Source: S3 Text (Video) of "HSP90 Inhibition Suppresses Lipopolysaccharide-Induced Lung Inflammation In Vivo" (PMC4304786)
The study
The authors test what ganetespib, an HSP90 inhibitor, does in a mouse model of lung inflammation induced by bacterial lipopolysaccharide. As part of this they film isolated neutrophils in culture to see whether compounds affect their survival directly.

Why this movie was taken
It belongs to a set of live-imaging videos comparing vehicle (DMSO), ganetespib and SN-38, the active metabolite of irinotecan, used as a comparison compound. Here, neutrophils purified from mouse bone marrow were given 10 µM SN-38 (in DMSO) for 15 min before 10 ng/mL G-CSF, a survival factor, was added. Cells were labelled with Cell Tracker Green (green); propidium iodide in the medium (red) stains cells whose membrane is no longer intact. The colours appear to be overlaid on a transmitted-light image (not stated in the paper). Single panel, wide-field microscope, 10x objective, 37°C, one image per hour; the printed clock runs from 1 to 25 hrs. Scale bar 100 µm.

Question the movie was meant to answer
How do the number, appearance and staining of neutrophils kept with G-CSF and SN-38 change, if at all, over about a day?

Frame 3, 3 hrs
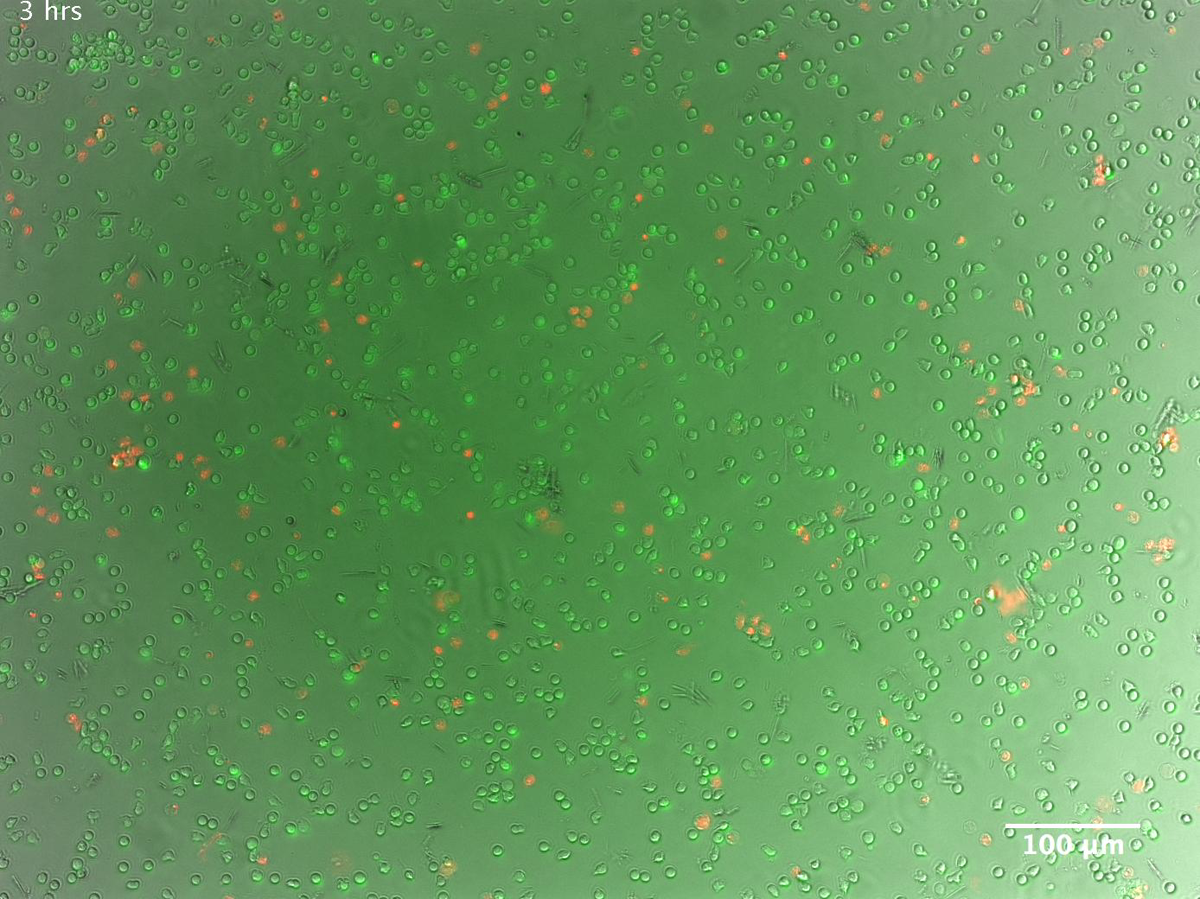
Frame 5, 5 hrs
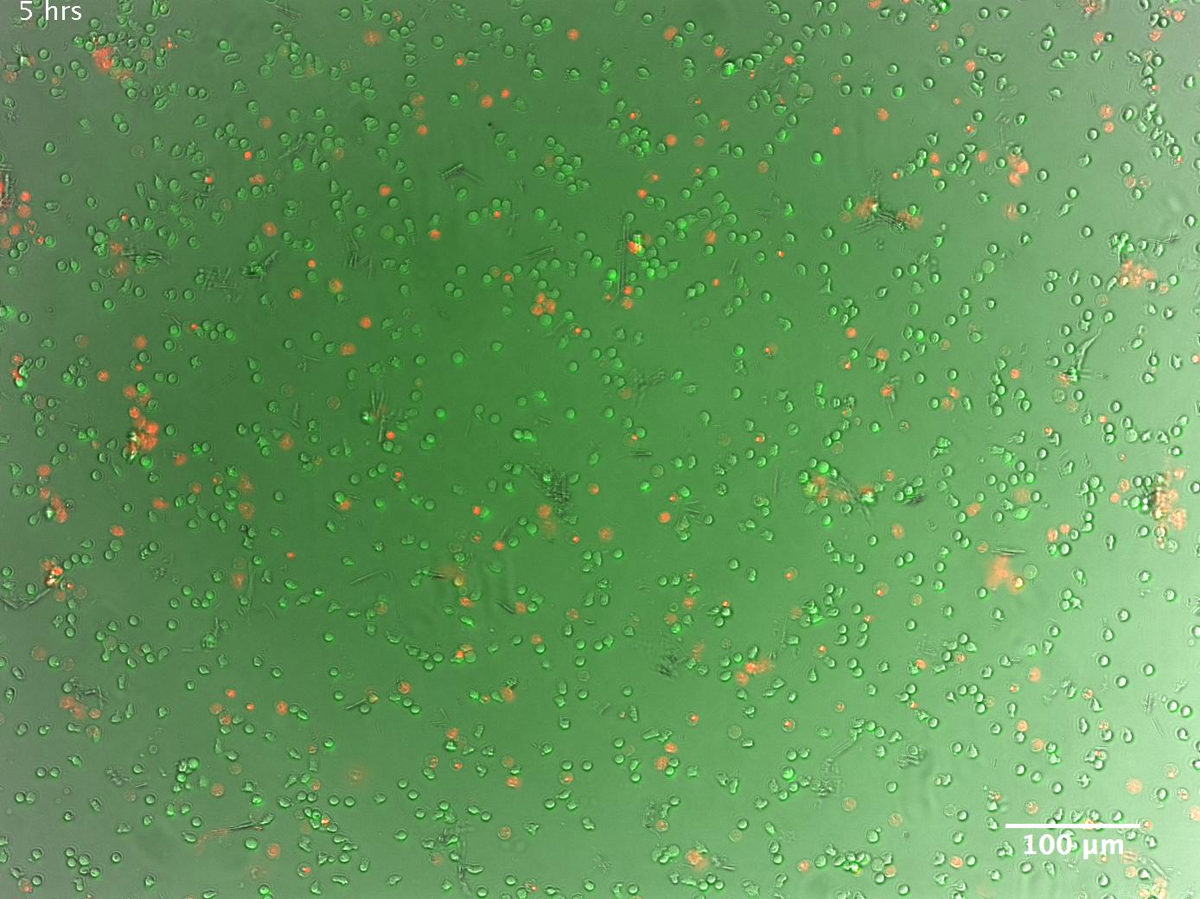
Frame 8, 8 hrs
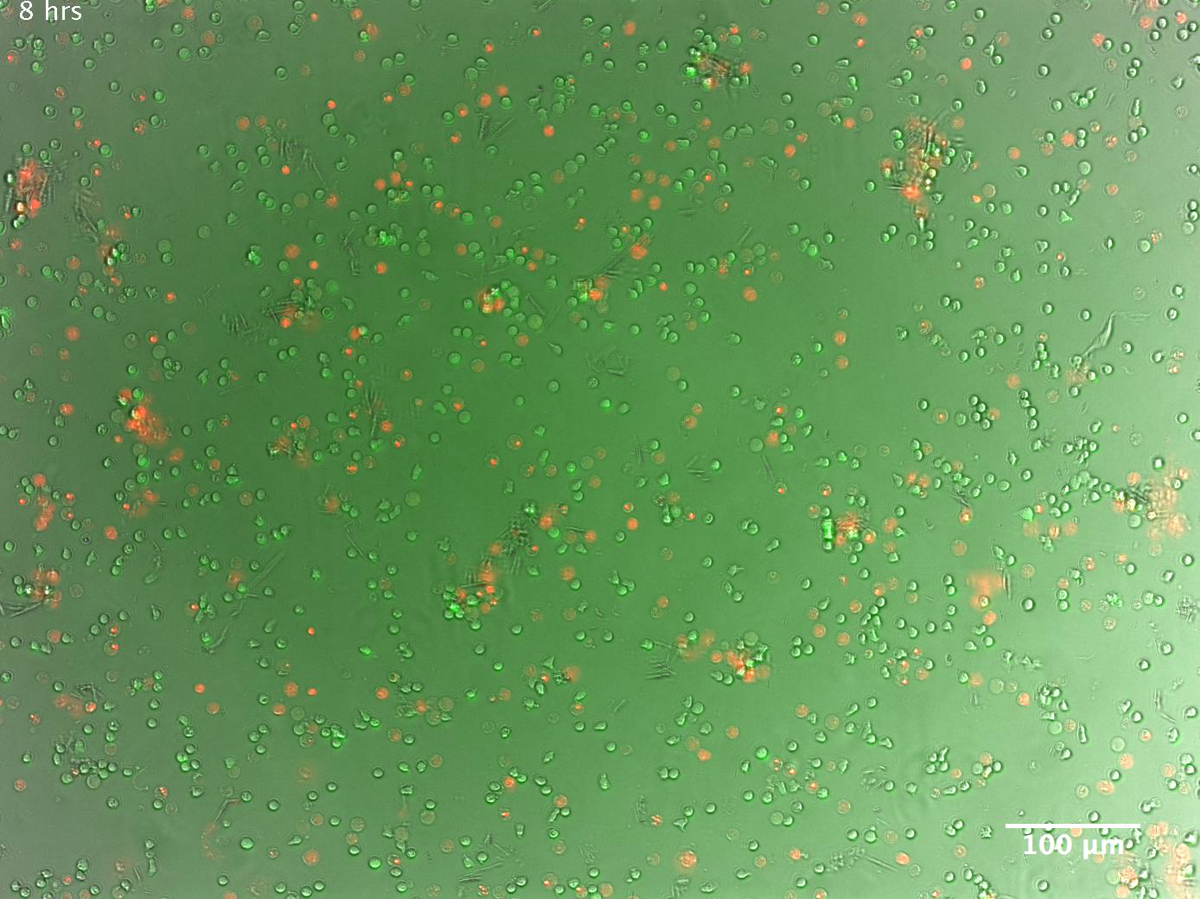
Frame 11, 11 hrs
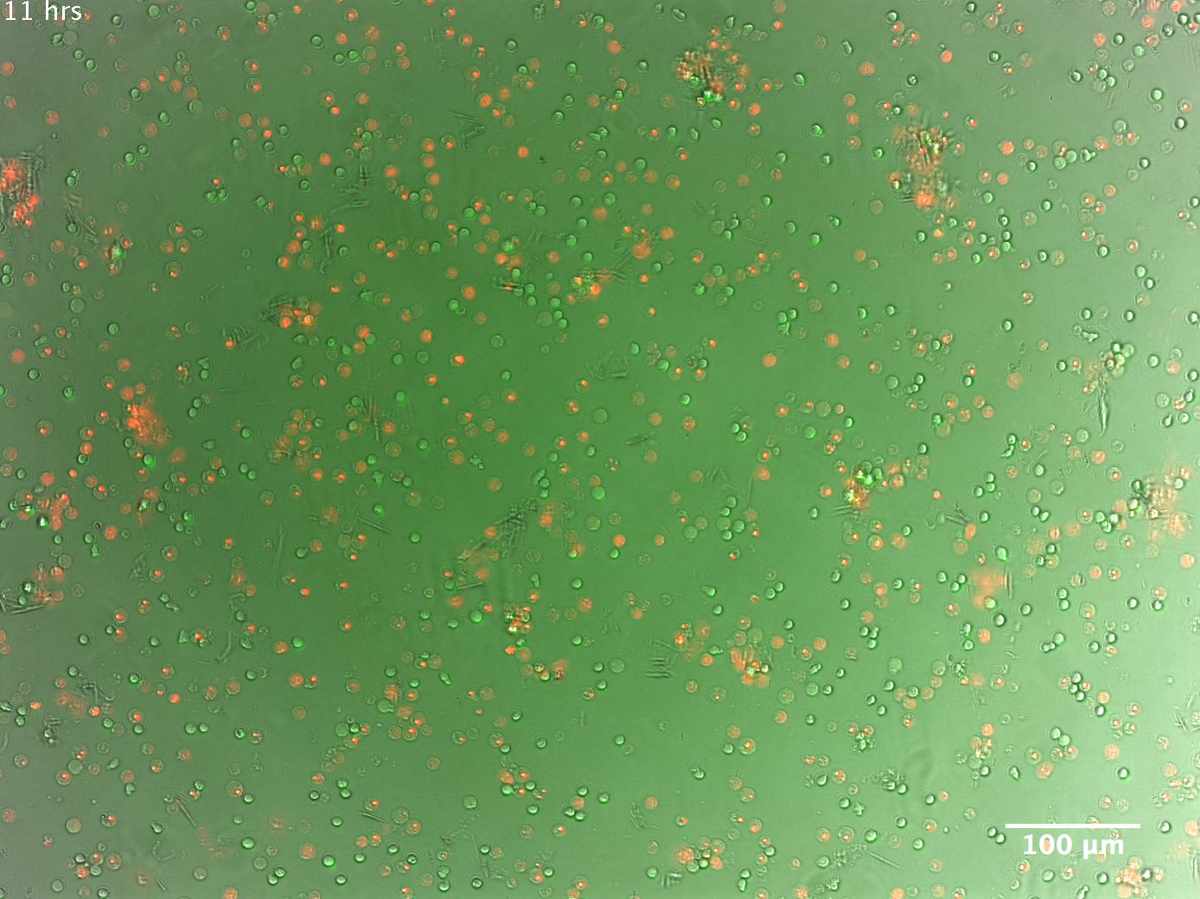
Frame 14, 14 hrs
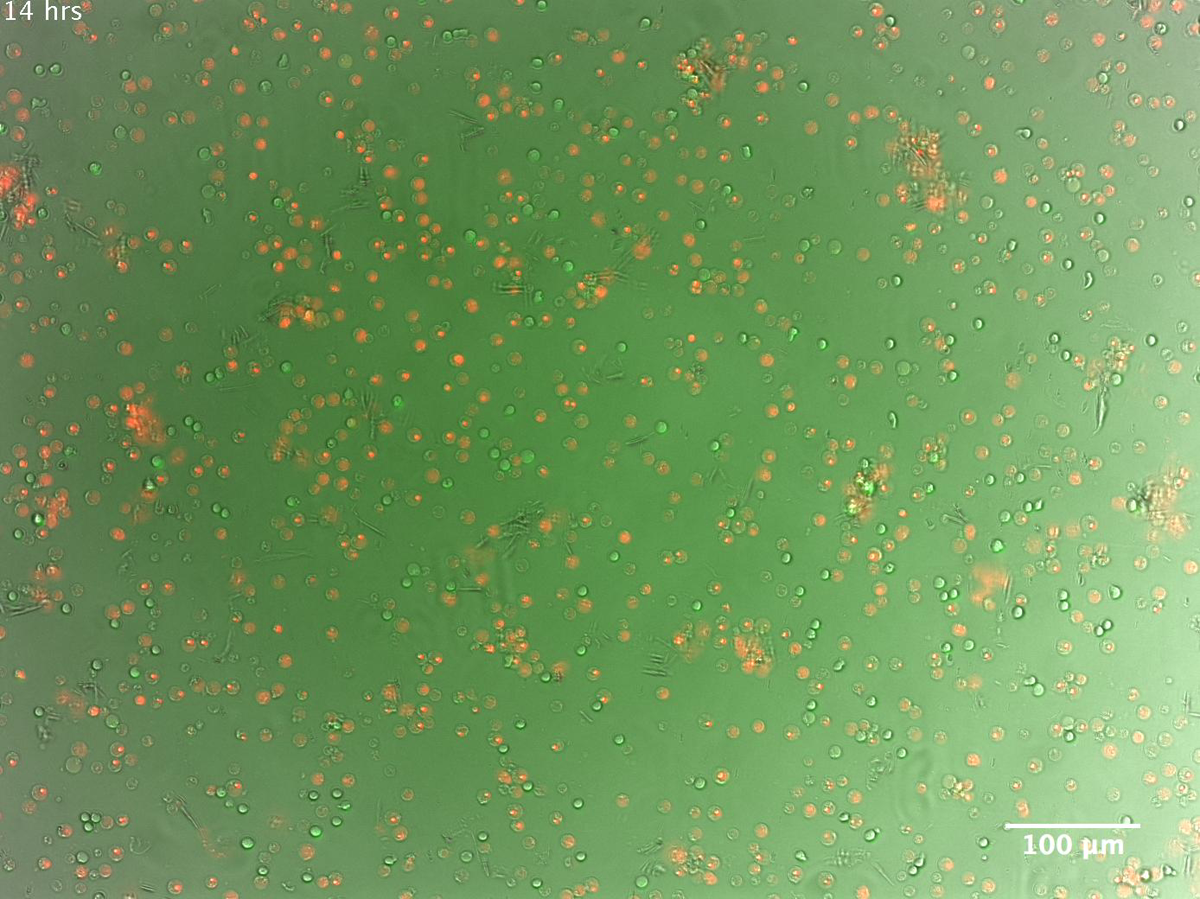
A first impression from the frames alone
Dying neutrophils pass through a swollen, pale state before propidium iodide fully reaches a single compact nuclear spot. Seen: from about 7 h, many cells become wide, flat discs with little Cell Tracker Green and little or no propidium iodide. Later, discs of similar width hold one or a few compact stained spots. Known: secondary necrosis can proceed through gasdermin E or NINJ1, and small labelled molecules can leave a cell before large-scale rupture. Inference: loss of cytosolic dye and swelling may come before full access to DNA, suggesting staged permeability (small pores, then rupture) rather than one break. Alternatives are flattening that dilutes the Cell Tracker signal per area, slow propidium iodide loading, or faint staining hidden by the bright background. Hourly frames do not follow enough single cells to fix the order.

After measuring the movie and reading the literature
Some dying neutrophils swell before bright nuclear dye
In 14 hand-picked neutrophils dying in the presence of SN-38, the cell was a swollen disc with little or no red death dye one frame before bright red staining, but it cannot be said that the green dye left before the red dye began to enter.

Two limits come first. The first reader's own test, weak PI in the pale discs, came out partly against the claim: 7 of 14 discs carry red above the 99th percentile of background. The decisive test, single cells imaged every minute or two, cannot be made from hourly frames, and no marker here identifies a pore or a death pathway.

What is seen is narrower. Neutrophils kept with SN-38 die in large numbers, and the paper follows this only as percent PI-positive cells (Fig. 4B). I separated PI (R minus B) from Cell Tracker (G minus B) and found 43 automatic candidates for a swollen disc that turns red; 14 were clean by eye. As discs these had a median red of 5.5 units against 0.0 in 1137 intact cells, and 14-48 units one hour later. At least 3 of 14 were swollen, still clearly green and almost without red. Thus swelling can come before bright PI and before dye loss.

Without hand selection the effect is modest: 39 of 256 disc-sized rings gained red in the next hour (15.2%), against 8.5% of live cells and 6.9% of random points. The remaining 217 did not; the set includes needles and debris.

The proposed order of dyes is not established. Across the 14, red rises as green falls (Spearman -0.78), which fits leak-out and trickle-in together. Integrated green is about half that of intact cells, against flattening, but the difference is about one background SD.

The compact spot is not general. Of 76 newly red objects, 40 were diffuse and 22 compact at first detection; 12 of those 22 became diffuse and 7 stayed compact. In the selected 14, 6 were compact in the first red frame and 12 at some time. There are several routes, and this is one.

In other movies I measured two: one convincing case with ganetespib (3 hits in 72 rings), none with DMSO (1 in 84). Few cells die there, so dependence on SN-38 is untested.

The best explanation is ordinary lytic death with gradual permeabilization. Swollen, PI-positive mouse neutrophils dependent on gasdermin E are the nearest known result (PMC10776763). Gradual leak before full nuclear staining is known in L929 cells (PMC8720079) and macrophages (PMC5682879). A single break with slow PI loading remains possible. What is left as new is this sequence in SN-38-treated neutrophils, perhaps slower than in macrophages, but its duration was not measured.

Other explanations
1. A single break with slow PI loading or weak initial staining. For: 7 of 14 discs have weak red; red and green change together; hourly frames; 11 of 14 reach 20 units by the next frame. Against: at least 3 swollen discs are still green with almost no red. About 30%; the movie cannot separate it from small pores followed by rupture.

2. Flattening dilutes green, membrane intact. For: the integrated green is noisy (background SD 770, close to the 767-unit difference between medians) and the groups were not the same cells before and after. Against: the integral is about half (P=0.001) and red follows in the selected cells. About 10% as the sole cause.

3. PI hidden by the green background. Partly true: unmixing recovers red 5-9 in about half of the discs. It does not explain the discs at 2-4 units. Counted within rival 1.

4. Wrong linking of neighbours. For: random hit rate 6.9%, and most of the 43 candidates were not clean. Against: isolated cases 15, 24, 25, 29, 30, 36, 40. About 5% for the selected set.

5. Drift or focus. Against: frame-to-frame shift under 2 px in frames 5-12, and discs lie beside sharp cells. Two of the shifts used for later cases, near frames 13-14, measured almost 5 px, so those cases are less secure. Under 5%.

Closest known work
Nearest: PMC10776763, opened in passages. Mouse bone-marrow neutrophils with PI, every 5 min: some swell ('puffed'), are PI-positive and lyse, dependent on gasdermin E. Same cell, swelling and lysis. Differs: spontaneous death and cytokines rather than SN-38 in the passages read; no cytosolic dye sequence found. It argues lytic neutrophil death is independent of apoptosis, against calling these cells secondary necrosis.

PMC8720079, opened in passages: L929 secondary necrosis; gradual permeability, dextran influx before SYTOX nuclear staining, efflux mainly once SYTOX-positive. Same staged leak; different cell and stimulus. Its efflux result argues against dye loss first.

PMC5682879, opened in passages: macrophage pyroptosis; small DNA dye enters, cells then swell, fluorescent proteins leave 4-5 min later, larger dyes stain more slowly. Same staging; minutes, not hours.

PMC10657445, opened in passages: swelling triggers NINJ1 oligomerization; in secondary necrosis NINJ1 loss reduces LDH release but not SYTOX entry. MEFs, not neutrophils.

PMC6294780 and PMC12697764: seen in search only, not opened.

What is left as new: only the sequence in SN-38-treated neutrophils with a cytosolic dye, and its possible slowness.

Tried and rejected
Texture segmentation missed pale discs. Checks failed; the Hough version in a check fired on thousands of false circles, and only its background-noise sample was used. Ring scores still include needles and debris, so their counts are not cell counts. Rejected: 'green dye leaves before red enters' as a fixed order (7 of 14 discs have weak red); a compact spot as the general first pattern (40 of 76 diffuse at onset, 22 compact) or as the end point (12 of 22 become diffuse). Some small or crenated cells redden in lobes without a visible disc stage at hourly sampling. How long discs last and what fraction of all deaths use this route were not measured.

